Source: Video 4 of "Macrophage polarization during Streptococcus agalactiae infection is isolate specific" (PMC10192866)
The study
The authors infect THP-1 macrophages (human monocytic leukaemia cells differentiated with PMA) with 12 live isolates of Streptococcus agalactiae (Group B Streptococcus, GBS) and measure phagocytosis, surface markers, cell death, metabolism and morphology.

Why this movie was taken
It is one of four real-time movies: non-stimulated macrophages and macrophages with a serotype Ia, Ib or III isolate. By file number, this is the serotype III one (isolate 231, ST-17, from the blood of a newborn with early-onset disease); no label in the frames confirms it. Serum-opsonised live bacteria were added at 10 per macrophage. Single greyscale panel; no fluorescent marker is described for these movies. Nikon TE2000-E microscope, 37°C, one image per 30 s for 3 h (about 360 images). The paper states 600x magnification; there is no scale bar or printed clock.

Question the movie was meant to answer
How do the macrophages behave during 3 h with this isolate (shape, movement, contact with bacteria and other cells, survival), and does this differ from non-stimulated cells or cells given other isolates?

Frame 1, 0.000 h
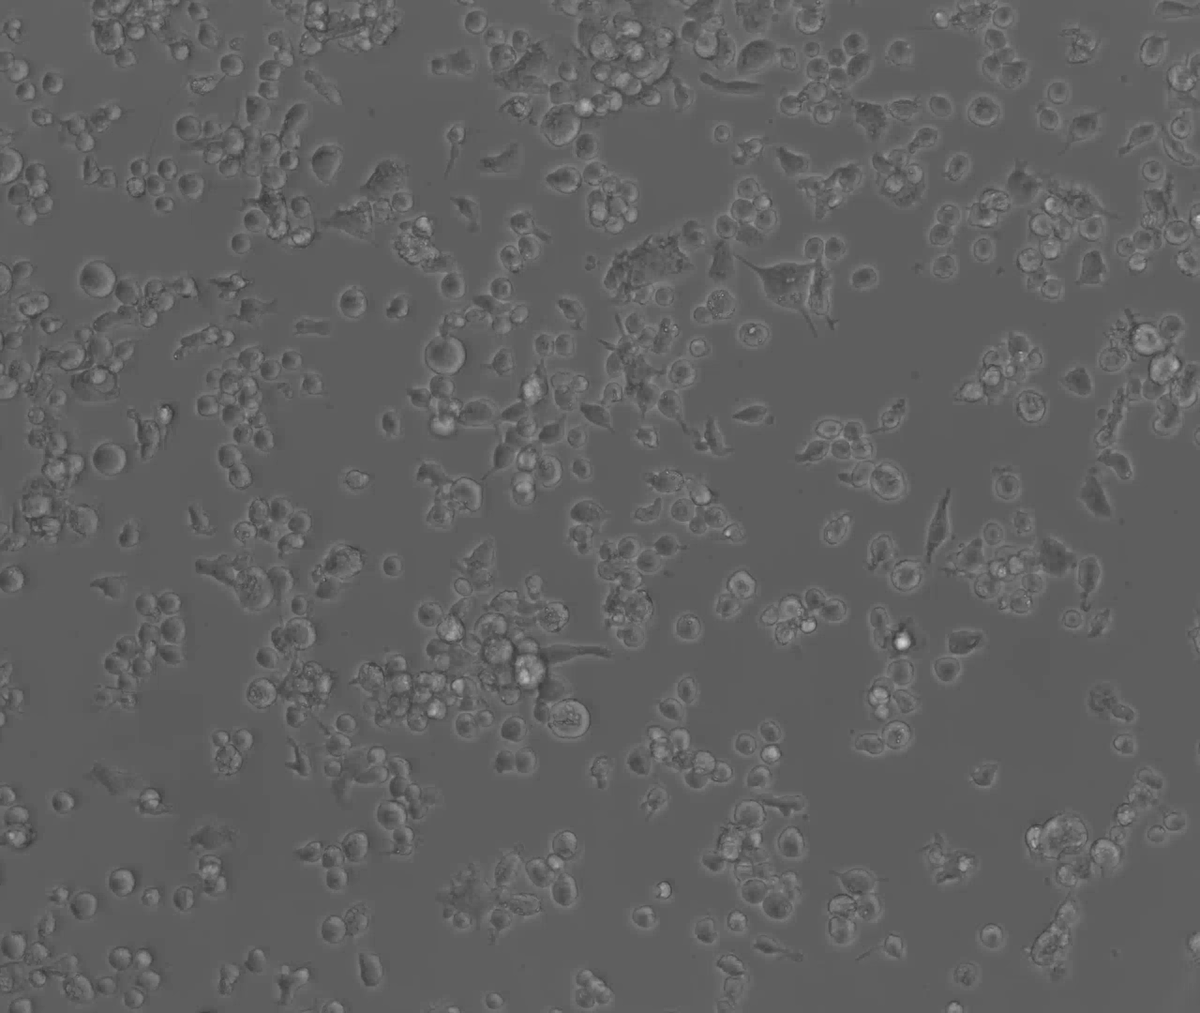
These are THP-1 monocytic cells that PMA, by activating protein kinase C, has pushed out of division and into adherent, macrophage-like cells. Such cells normally probe the surface with actin-driven protrusions and take up opsonised particles: complement and Fc receptors bind the serum proteins on a bacterium, actin closes a phagocytic cup around it, and the phagosome then fuses with lysosomes. GBS can resist this. From other work, its sialylated capsule limits complement deposition, it can survive for a time inside phagosomes, and its pore-forming β-haemolysin/cytolysin can kill the host cell. At ten bacteria per macrophage, the movie tests which side prevails over 3 h.

At the start the population is mixed. Many cells are still round and sit singly or in grape-like clusters, which suggests weak spreading and cell-cell adhesion. Others have flattened into spindle or polygonal forms, including one broad cell with long tapering processes, so their cytoskeleton is already pulling against the substrate. A few are swollen or granular, and some highly refractile round bodies are probably loosely attached or dying cells. Widespread lysis is not evident. Single cocci, about 1 µm across, cannot be identified with confidence, so neither binding nor uptake can be judged yet, and this rounding and clustering cannot be attributed to infection.

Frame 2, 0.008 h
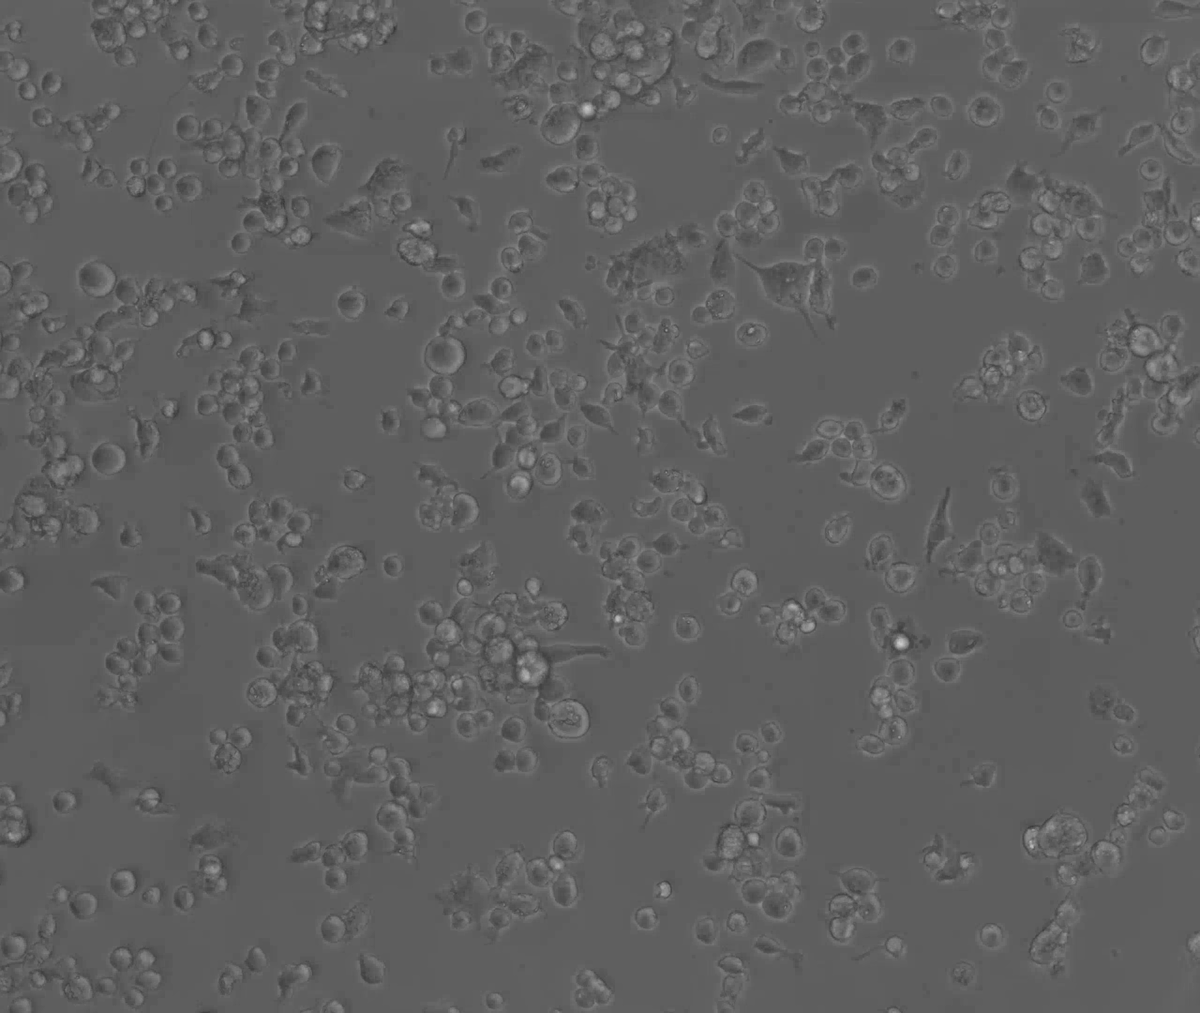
The macrophages are already remodelling their edges and contacts, but nothing yet separates infection from ordinary behaviour. A small cell below the central clusters now trails a longer, tapered tail, probably because actin protrusion and myosin contraction are pulling against a lingering adhesion. Near the middle, an angular cell and its granular partner have become rounder, which suggests that their cortical tension or adhesion has changed. Round cells in several clusters have also shifted against one another. Such shifts are fast for macrophage crawling over a nominal 30 s, so cells resting loosely on others may be rolling or settling after the bacteria were added.

Firmly spread cells, including the broad one with long processes, keep their positions and outlines, as does the large round cell with internal vesicles. Some rounded cells look brighter or dimmer, but a change in height could cause this, so it is not evidence of death. Bacterial binding and uptake remain unresolved.

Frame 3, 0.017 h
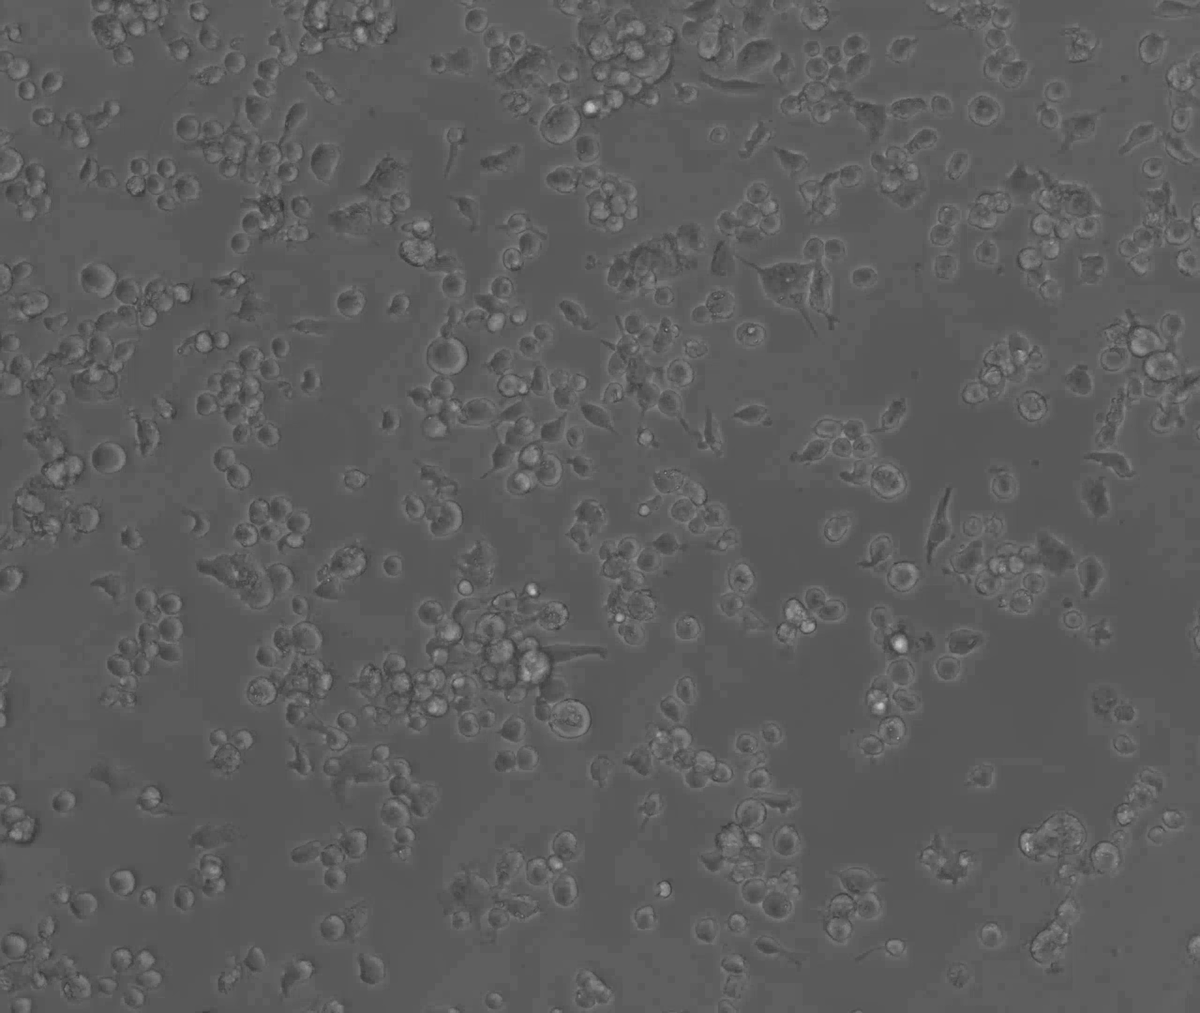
The adherent macrophages keep switching between extending and retracting processes, as expected when actin-driven protrusion, myosin contraction and adhesion release run at once in different cells. Right of centre, one cell of a touching pair pushes out a thin, dark foot while its neighbour stays round. Nearby, a cell beside a cluster draws in its tapered tail and broadens, and an isolated cell lower down loses its short tail and becomes more compact. Two round cells on that cluster's edge also move to lie side by side.

Rolling or settling, suggested earlier, could explain the round cells but not these changes in anchored cells. Their size suggests very quick remodelling, or a true interval longer than the nominal 30 s. The slender spindle and the broad cell with long processes hold their shape, so adhesion is not failing generally. No cell visibly lyses, and bacterial contact is unresolved, so this could be ordinary probing rather than a response to GBS.

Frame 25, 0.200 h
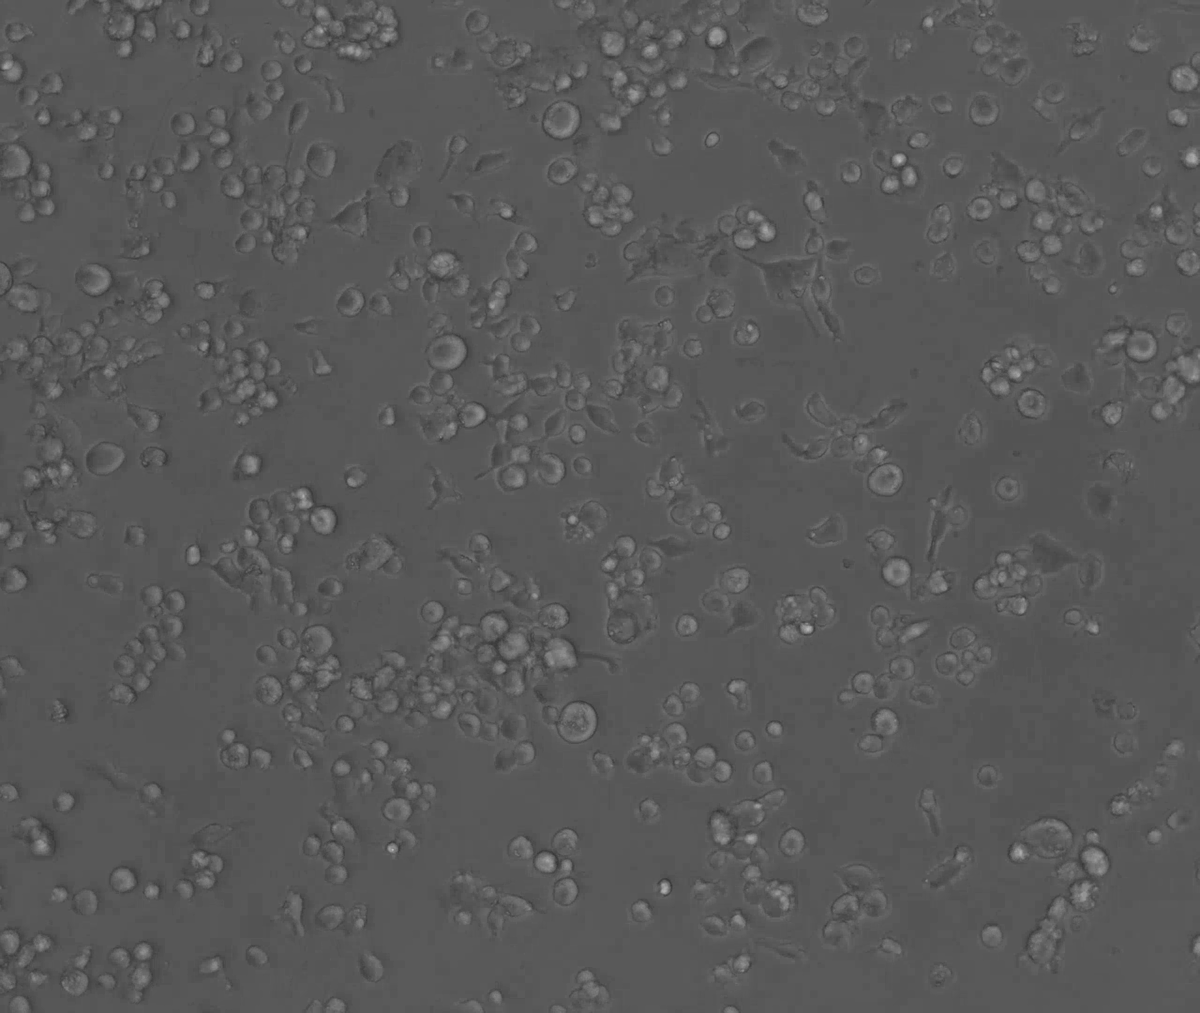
The macrophages are now rearranging in two ways, by active shape change in anchored cells and by passive regrouping of loose ones, and one cell probably dies. Near the middle, a thin cell lying along an oval neighbour still has a smooth outline at about 0.14 h, but by 0.200 h only a tight group of small, refractile bodies is left in its place. Blebbing and fragmentation, as in apoptosis, fit this best. The neighbour keeps its outline, and a death this early need not be due to GBS.

Toward the lower right, a ruffled body resolves into two cells that part over several minutes. One elongates behind a round head and the other becomes a spindle, so actin protrusion, contraction and release of cell-cell contacts are probably working together. Near the middle, a granular clump also flattens into a broader, thinner sheet, suggesting stronger adhesion there.

Below the ruffled body's far neighbour, a granular round cell appears in open space and docks against a cluster within about two minutes, keeping its shape, which favours drifting or rolling over chemotaxis.

The broad cell with long processes stays anchored. Widespread lysis is not seen, and uptake of GBS still cannot be judged.

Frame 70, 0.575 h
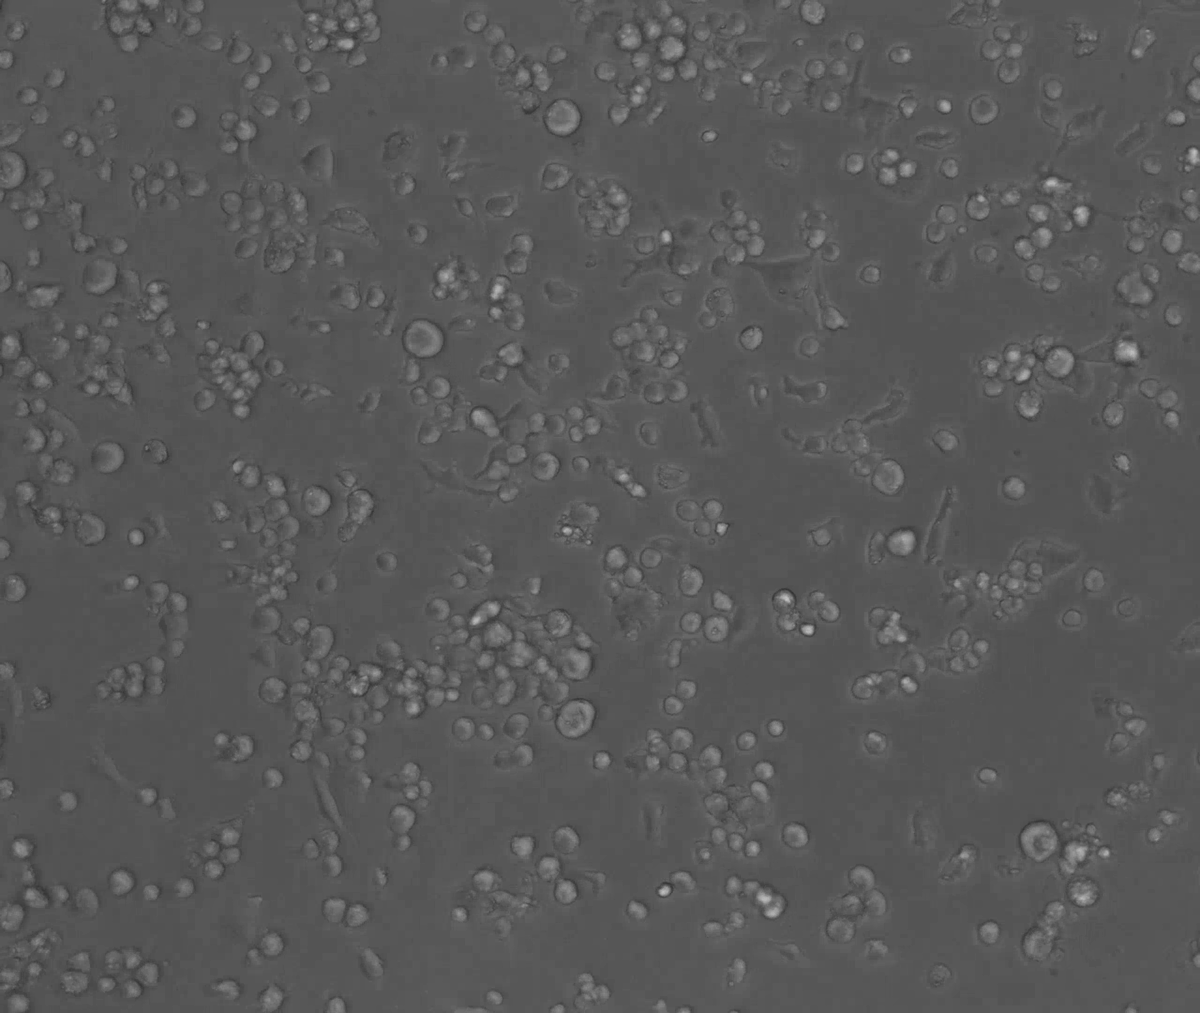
The macrophages are now pulling on their neighbours in one place and losing individual cells in another. Toward the right, a large round cell moves nearly three of its own diameters, most of it within about 15 minutes, then stops against a grape-like cluster. A thin, flattened cell bridges the gap while it travels. A tether shortened by actomyosin would explain this better than free drifting, though the round cell crawling by itself is also possible.

In the lower right, two cells beside a broad, vesicle-filled cell probably die. A small round one fades into a granular residue within about 3 minutes by 0.43 h, which resembles lysis. A refractile oval one is intact at 0.475 h, bulges, and within about 2 minutes breaks into a spray of small, round bodies that stay put, as in apoptotic blebbing. The vesicle-filled cell itself rounds up with an intact outline, so it has probably only released adhesions. The fragments near the middle remain since 0.2 h.

In other work, haemolytic GBS at this dose lysed THP-1 macrophages (PMC3617175), but no death dye or bacterium is visible here, so the cause is open. Most cells stay intact and the broad process-bearing cell and slender spindle remain attached.

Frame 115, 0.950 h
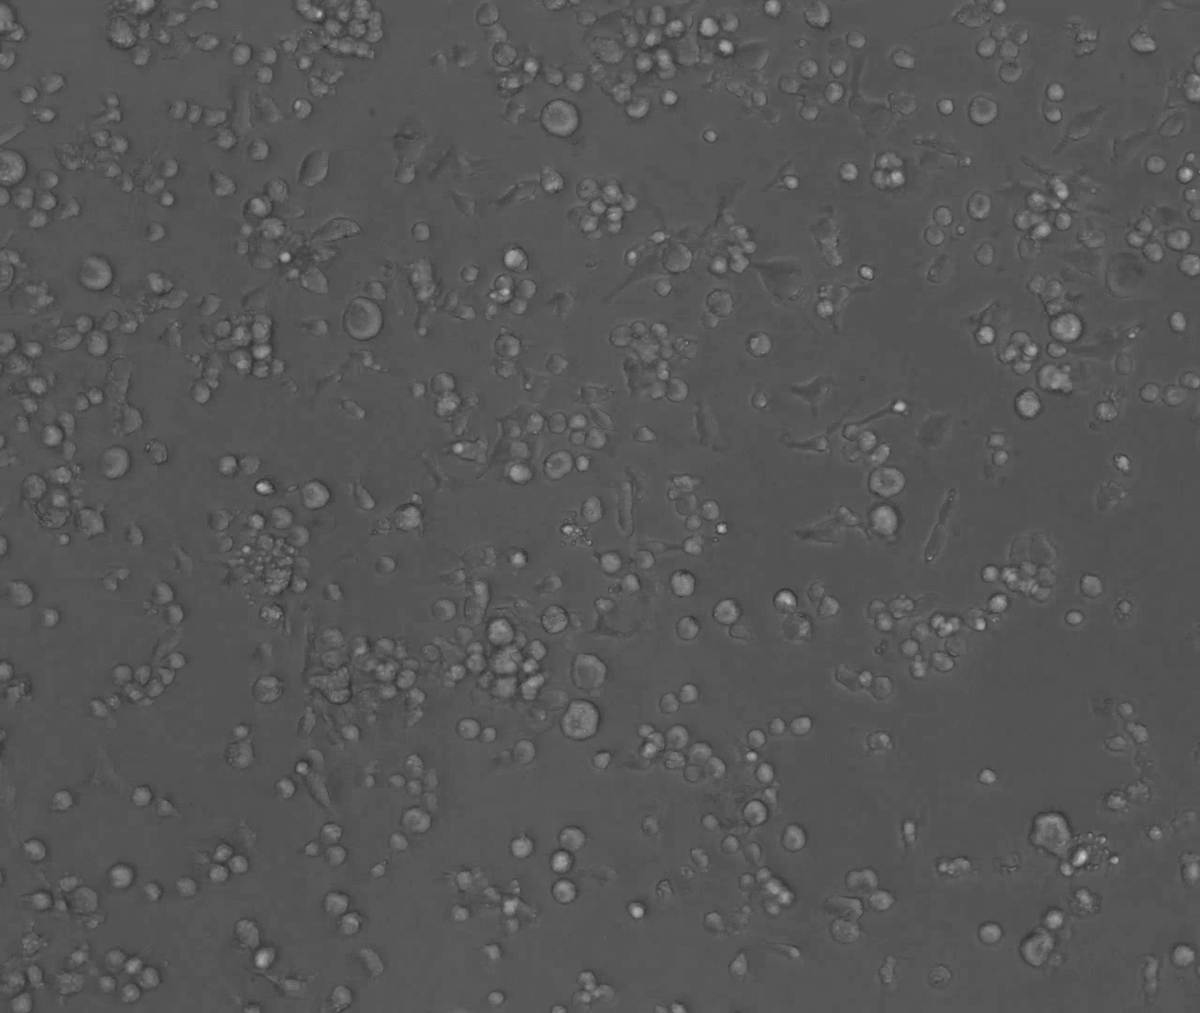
The macrophages keep condensing into contacts, and anchored cells probably do part of the pulling. The large round cell that earlier reached the grape-like cluster stays there, while the bright cell at the far end of its thin bridge closes the gap over roughly 10 minutes and then slides beside it. Actomyosin shortening of the bridge fits better than drift, though active crawling remains possible. Near the slender spindle, another large round cell moves away after about 0.74 h and docks against a similar cell, as a flattened cell spreads at its side.

The narrow arm beside the broad process-bearing cell behaves as a separate cell. It gathers into a rounded tip, flattens again by about 0.7 h, and by 0.9 h reaches a thin branch away from the broad sheet while a round neighbour settles against it. Repeated contraction and protrusion explain this, and the main sheet holds throughout.

In the lower right, the vesicle-filled cell becomes angular, then bumpy, suggesting renewed ruffling. The small bright bodies at its side are the remains of the neighbour that broke up, and they have not dispersed.

Widespread lysis is still not seen. GBS uptake remains unresolved, so these contacts cannot be attributed to infection.

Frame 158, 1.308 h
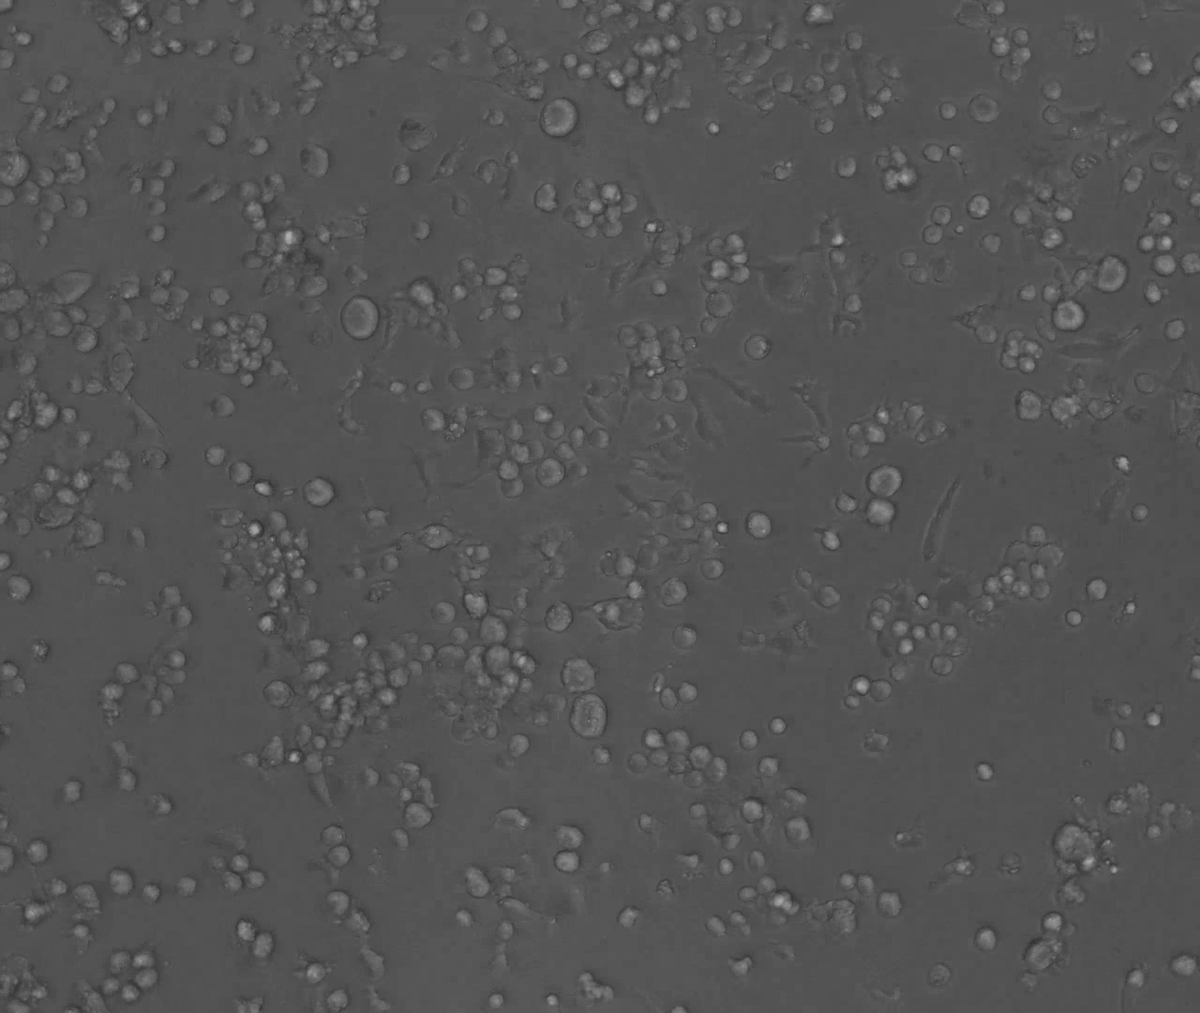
The anchored macrophages keep cycling between spreading and rounding, and some of the rounding is reversible. Of the docked large pair beside the slender spindle, the lower cell turns compact and refractile within about 7 minutes, then regains its duller look and stays in contact. A brief rise in cortical tension or cell height fits better than death. Near the upper right cluster, a granular cell spreads into a ragged sheet, then contracts within minutes and settles against a round neighbour.

A broad, faint cell nearby gets there by a less direct route: it draws up into an oval by about 1.13 h, becomes thin and folded a few minutes later, and then acquires a sharp, refractile rim and ends round. It has probably released its adhesions, and its membrane still looks intact. Meanwhile, long, thin cells extend left of the spindle, so protrusion is not failing generally.

The bumpy lower-right cell stays beside the small bright bodies left by its fragmented neighbour; no cell has visibly cleared them. Widespread lysis is still not seen, and neither GBS uptake nor a toxin effect can be inferred.

